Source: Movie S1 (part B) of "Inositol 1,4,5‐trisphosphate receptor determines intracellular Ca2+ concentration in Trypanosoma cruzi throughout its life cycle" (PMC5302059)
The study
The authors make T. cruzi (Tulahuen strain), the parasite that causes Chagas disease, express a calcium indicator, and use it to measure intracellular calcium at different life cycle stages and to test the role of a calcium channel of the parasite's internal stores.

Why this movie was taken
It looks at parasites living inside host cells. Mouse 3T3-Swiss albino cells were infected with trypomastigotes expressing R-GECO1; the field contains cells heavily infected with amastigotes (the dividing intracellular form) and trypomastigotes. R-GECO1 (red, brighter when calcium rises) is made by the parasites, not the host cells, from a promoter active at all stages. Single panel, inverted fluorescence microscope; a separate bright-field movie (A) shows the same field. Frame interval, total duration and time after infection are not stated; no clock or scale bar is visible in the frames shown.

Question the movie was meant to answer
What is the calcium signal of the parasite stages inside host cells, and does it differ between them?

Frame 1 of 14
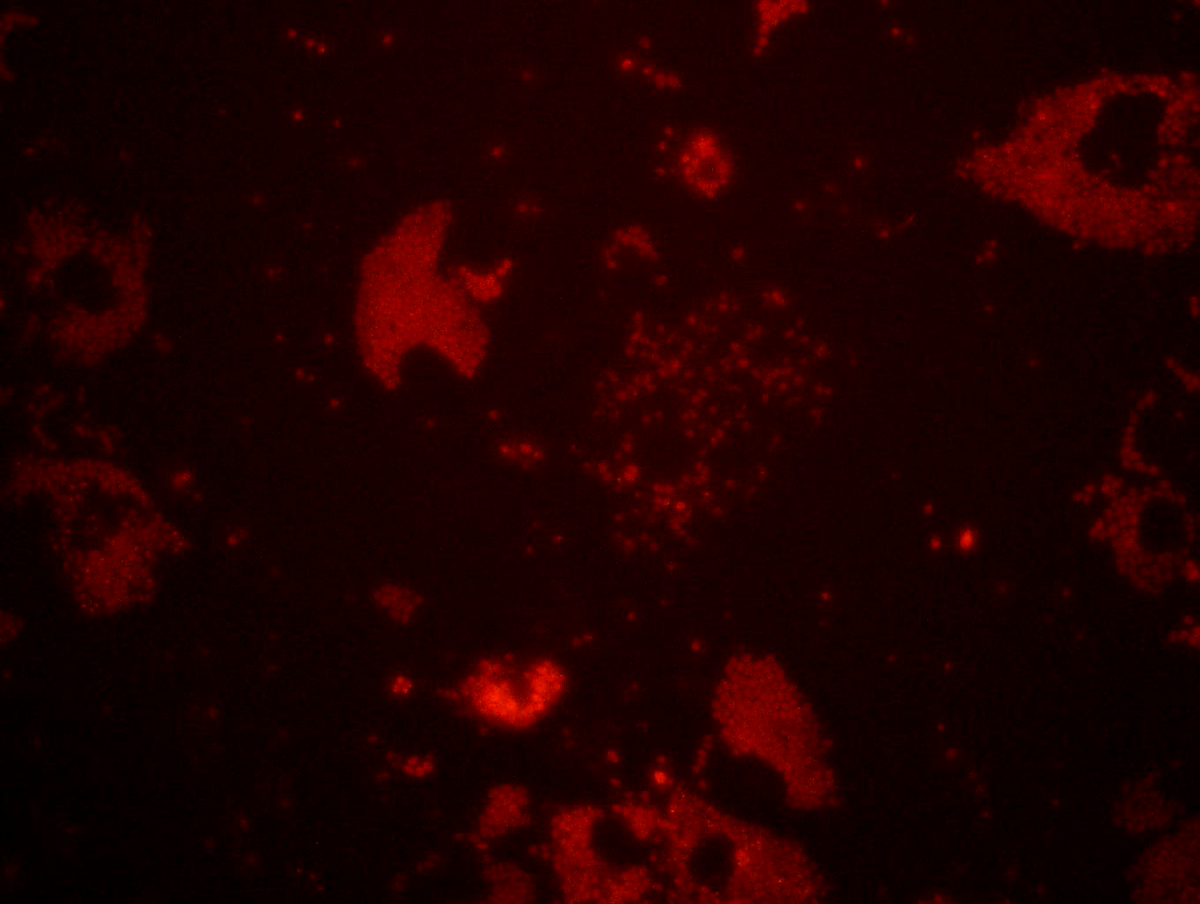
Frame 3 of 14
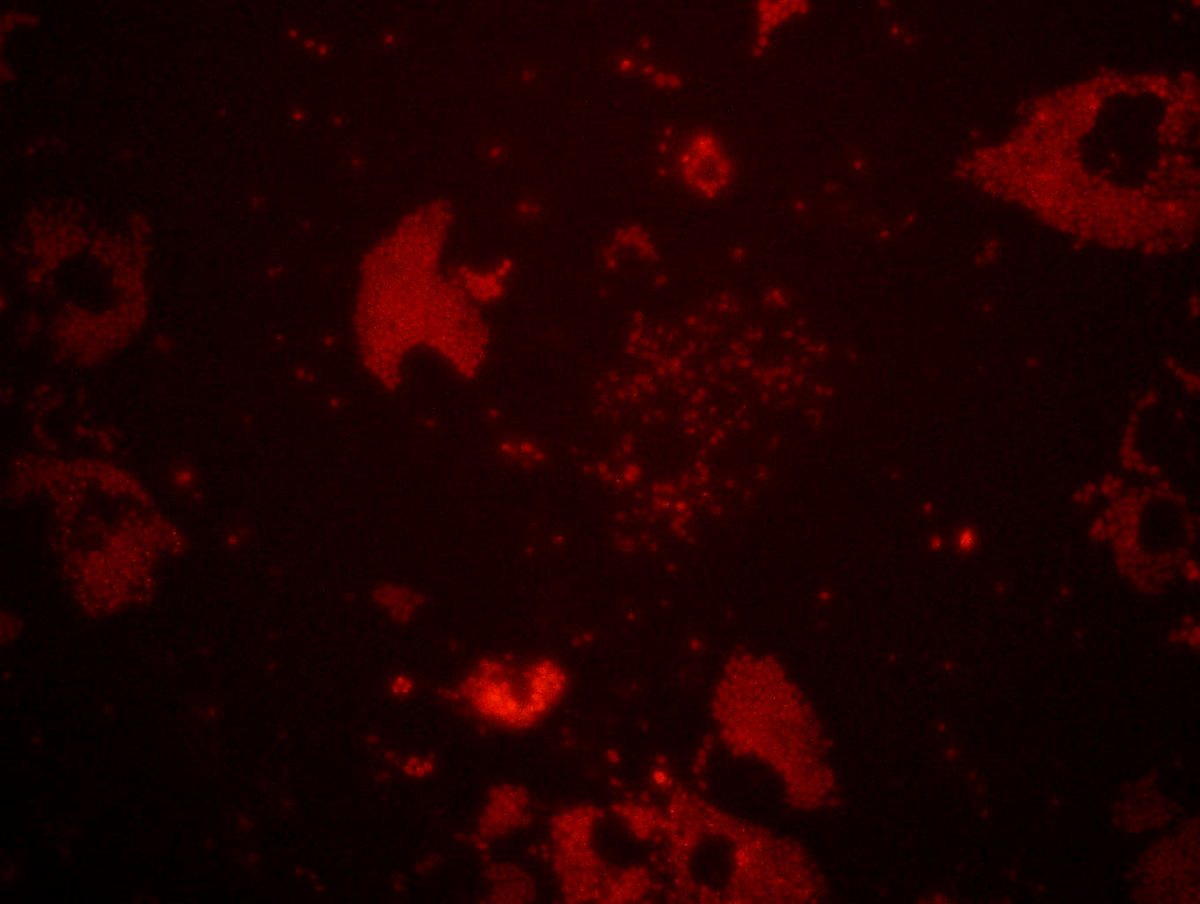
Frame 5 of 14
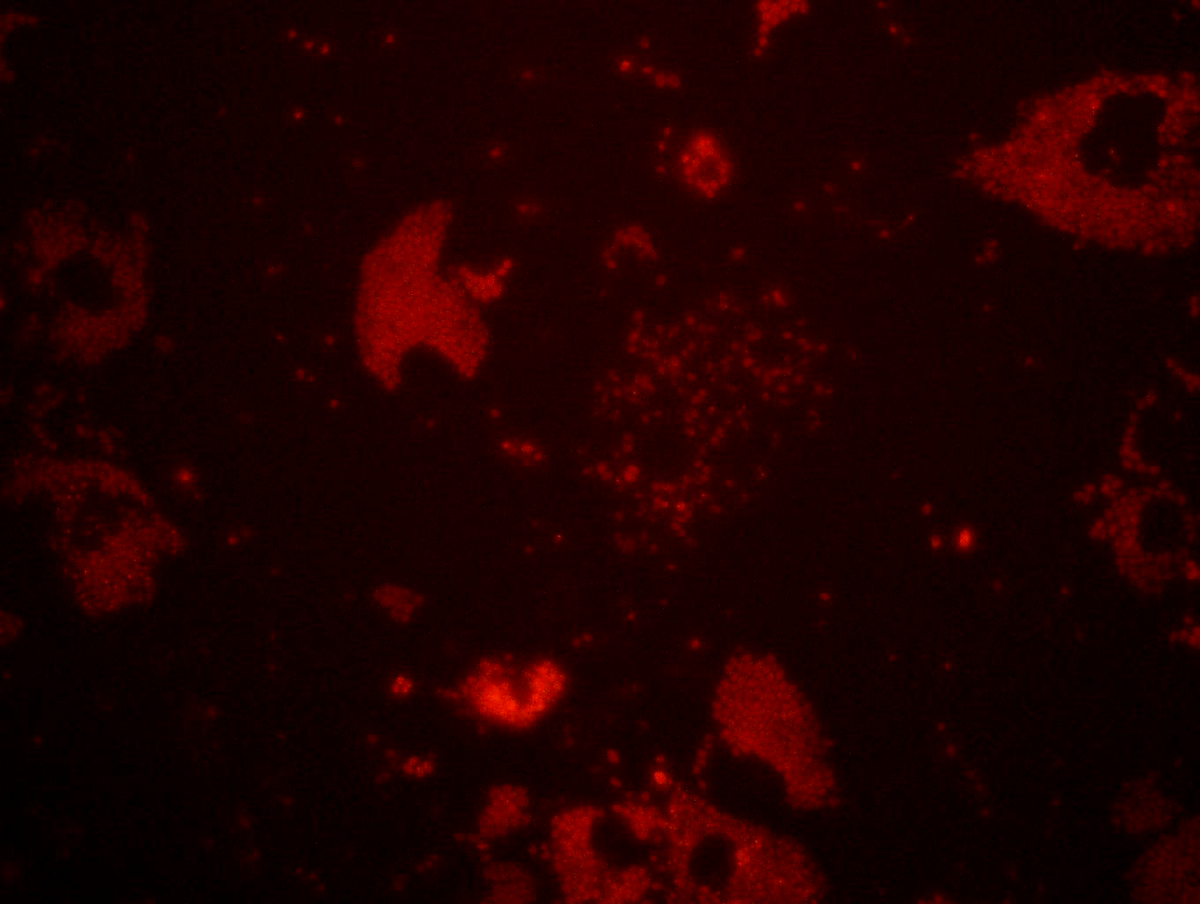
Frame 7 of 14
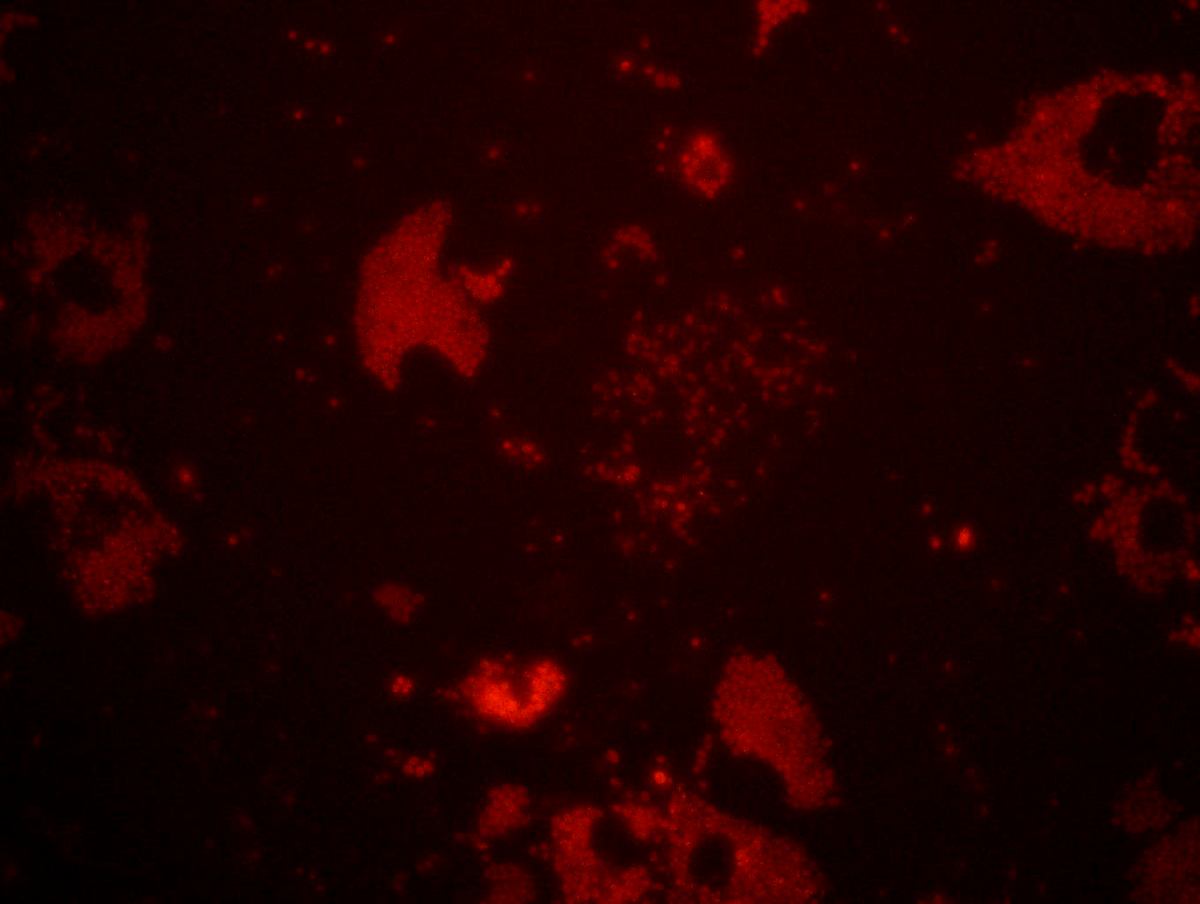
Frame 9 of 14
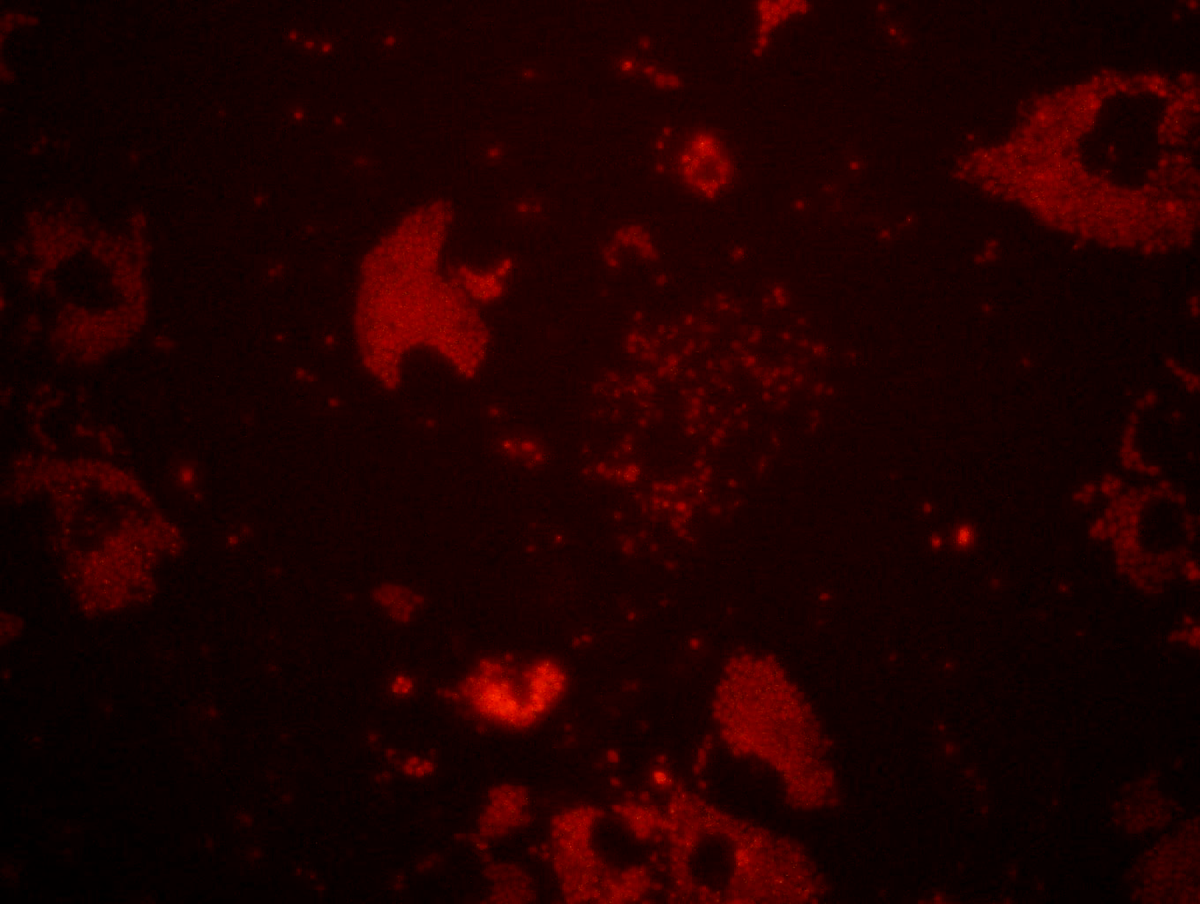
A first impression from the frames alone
A minority of bright, round R-GECO1 bodies persists among dim, motile parasites in one host cell. Frames: discrete bodies stay separately visible for the whole movie on a low background, and no body switches between bright and dim. Companion bright field: the cell is full, and fewer than half of its parasites have a separate R-GECO1 spot. Established: amastigotes and trypomastigotes can share a host cell, and non-dividing amastigotes have been described in other work. Inference: the parasites fall into a brighter and a dimmer class, not one continuum. The bright ones may be amastigotes late in converting, or amastigotes that stay behind and do not convert. If so, their calcium would track stage parasite by parasite and not follow the shared host cytosol. Trypomastigotes with high calcium or more indicator are the alternative.

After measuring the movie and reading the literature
Bright round parasites among dark, moving ones
In the one mouse cell in this movie that is packed with wriggling Chagas parasites, about 120 mostly round bodies glow steadily with a calcium indicator while most of the roughly 400 parasites counted give no separate glow, perhaps because two life stages share the cell.

The claim that two calcium classes track life stage cannot be tested on this movie. It has no stage marker, no calcium-insensitive reference and no simultaneous bright field, and only one host cell shows the pattern. What follows separates what is seen in that cell from what is inferred.

After multiplying in a host cell, Trypanosoma cruzi amastigotes become trypomastigotes and leave. The source paper reports lower calcium in trypomastigotes, and Fig. 2B uses this field, marking the speckled central cell as trypomastigotes.

Seen: 118-130 discrete fluorescent bodies per frame, against about 400 parasites in bright field. That is 0.30, compared with 0.67-0.74 in three amastigote cells; a permissive threshold gives 0.53 against about 1. Ninety-four of 118 bodies were followed through all frames with 5% median variation, and broken tracks gave only 1 possible switch-off in 118, where signal still remained. Ninety-four of 97 tracked bodies have aspect ≤1.4, while inserted rods of 14 px score 1.68. Their brightness lies inside the range of amastigotes in other cells, below the brightest three.

Two corrections follow. The remaining parasites are undetected rather than measured as dim: test bodies at 30% of the bright level were found, but at 15%, the value I calculate from the source's calibration, most were missed. Half of the cell's excess light lies away from the bodies, so faint parasites may contribute. And the bright bodies are not still; they move about as far as the bright-field parasites.

The best explanation, at about 58%, is asynchronous conversion: amastigotes or rounded intermediates left among finished trypomastigotes. Such mixtures are known in single host cells (PMC7112235). If right, many dots under the paper's trypomastigote arrowhead are not trypomastigotes; its conclusion would stand, since the real ones would be dimmer still. The chief alternatives remain open. The dots could be trypomastigotes seen end-on or with high calcium. Or brightness could report indicator amount: a calcium-insensitive protein in the ribosomal locus was visible only in dividing stages (PMC3688654). The source found similar maximal signal across stages, but not in this cell. Dormancy is unlikely because dormant forms are described as few.

What is left as new is small: a steady split in indicator signal among parasites of one host cell, pictured but not described in the text I read. Stage markers with a reference protein from the same promoter, or ionomycin applied to such a cell, would decide between calcium, indicator amount and stage.

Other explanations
1. Indicator amount rather than calcium (25-30% as main cause; compatible with the same stage reading). GFP integrated at the T. cruzi ribosomal locus was detected only in replicating stages (PMC3688654). Against: the source states similar maximal signal across stages with ionomycin (Fig. 1B), not tested in this cell.
2. The dots are trypomastigotes: a high-calcium subset, or the thick part seen end-on or in focus (about 25%). The source marks this cell as trypomastigotes. For: they move like their neighbours. Against: 94 of 97 aspect ≤1.4, no flicker. A short or end-on segment (8 px rod scores 1.40) is not excluded.
3. Mixed infection with weak or non-expressers (about 10%). Against: no excess of dark parasites in the three bright amastigote cells counted. Two dimmer cells had strict ratios 0.69 and 0.59, permissive about 1. The text says a clone was used for the stage comparison; for this movie it is not stated.
4. Dormant amastigotes (under 5%): reported as a small subpopulation, too few for about 120 of 400.
5. Dying parasites or granules (about 5%), not excluded.
6. Drift, bleaching, duplicated frames: excluded.

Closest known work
PMC7112235 (opened, passages) is nearest: amastigotes, some replicating, and trypomastigotes coexist in one host cell, also live in vitro, with transitional forms. Same: mixed stages in one cell. Left as new: only the steady split in an R-GECO1 signal between parasites of one cell, 1 cell, stage unproven.
PMC5302059 (source, opened): lower signal in trypomastigotes, compared between host cells or separate parasites.
PMC3688654 (opened, passages): stage-dependent brightness of a calcium-insensitive reporter; the main confound.
PMC5906098 (opened, passages): non-dividing amastigotes beside dividing ones or in cells full of trypomastigotes; no calcium.
PMC10128032 (abstract only): amastigote flagella beat.
PMC4534300 (abstract only): amastigote-to-trypomastigote transformation and the IP3 receptor.

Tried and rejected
Drift, bleaching, duplicated frames. Two resolved peaks: not shown. Brightness against motion: rho -0.18, p 0.09, no clear link. Bodies at calmer sites in bright field: no. Dimmer bodies fluctuate relatively more: rho -0.61, as noise would give. Switching hidden in broken tracks: 1 of 118 and 1 of 125 candidates, none vanishing. Dim parasites measured directly: not possible at the expected 15%. Left-mid cell as a repeat: no. My first report misread the contrast bins of; corrected here. Six searches gave no within-cell calcium comparison.

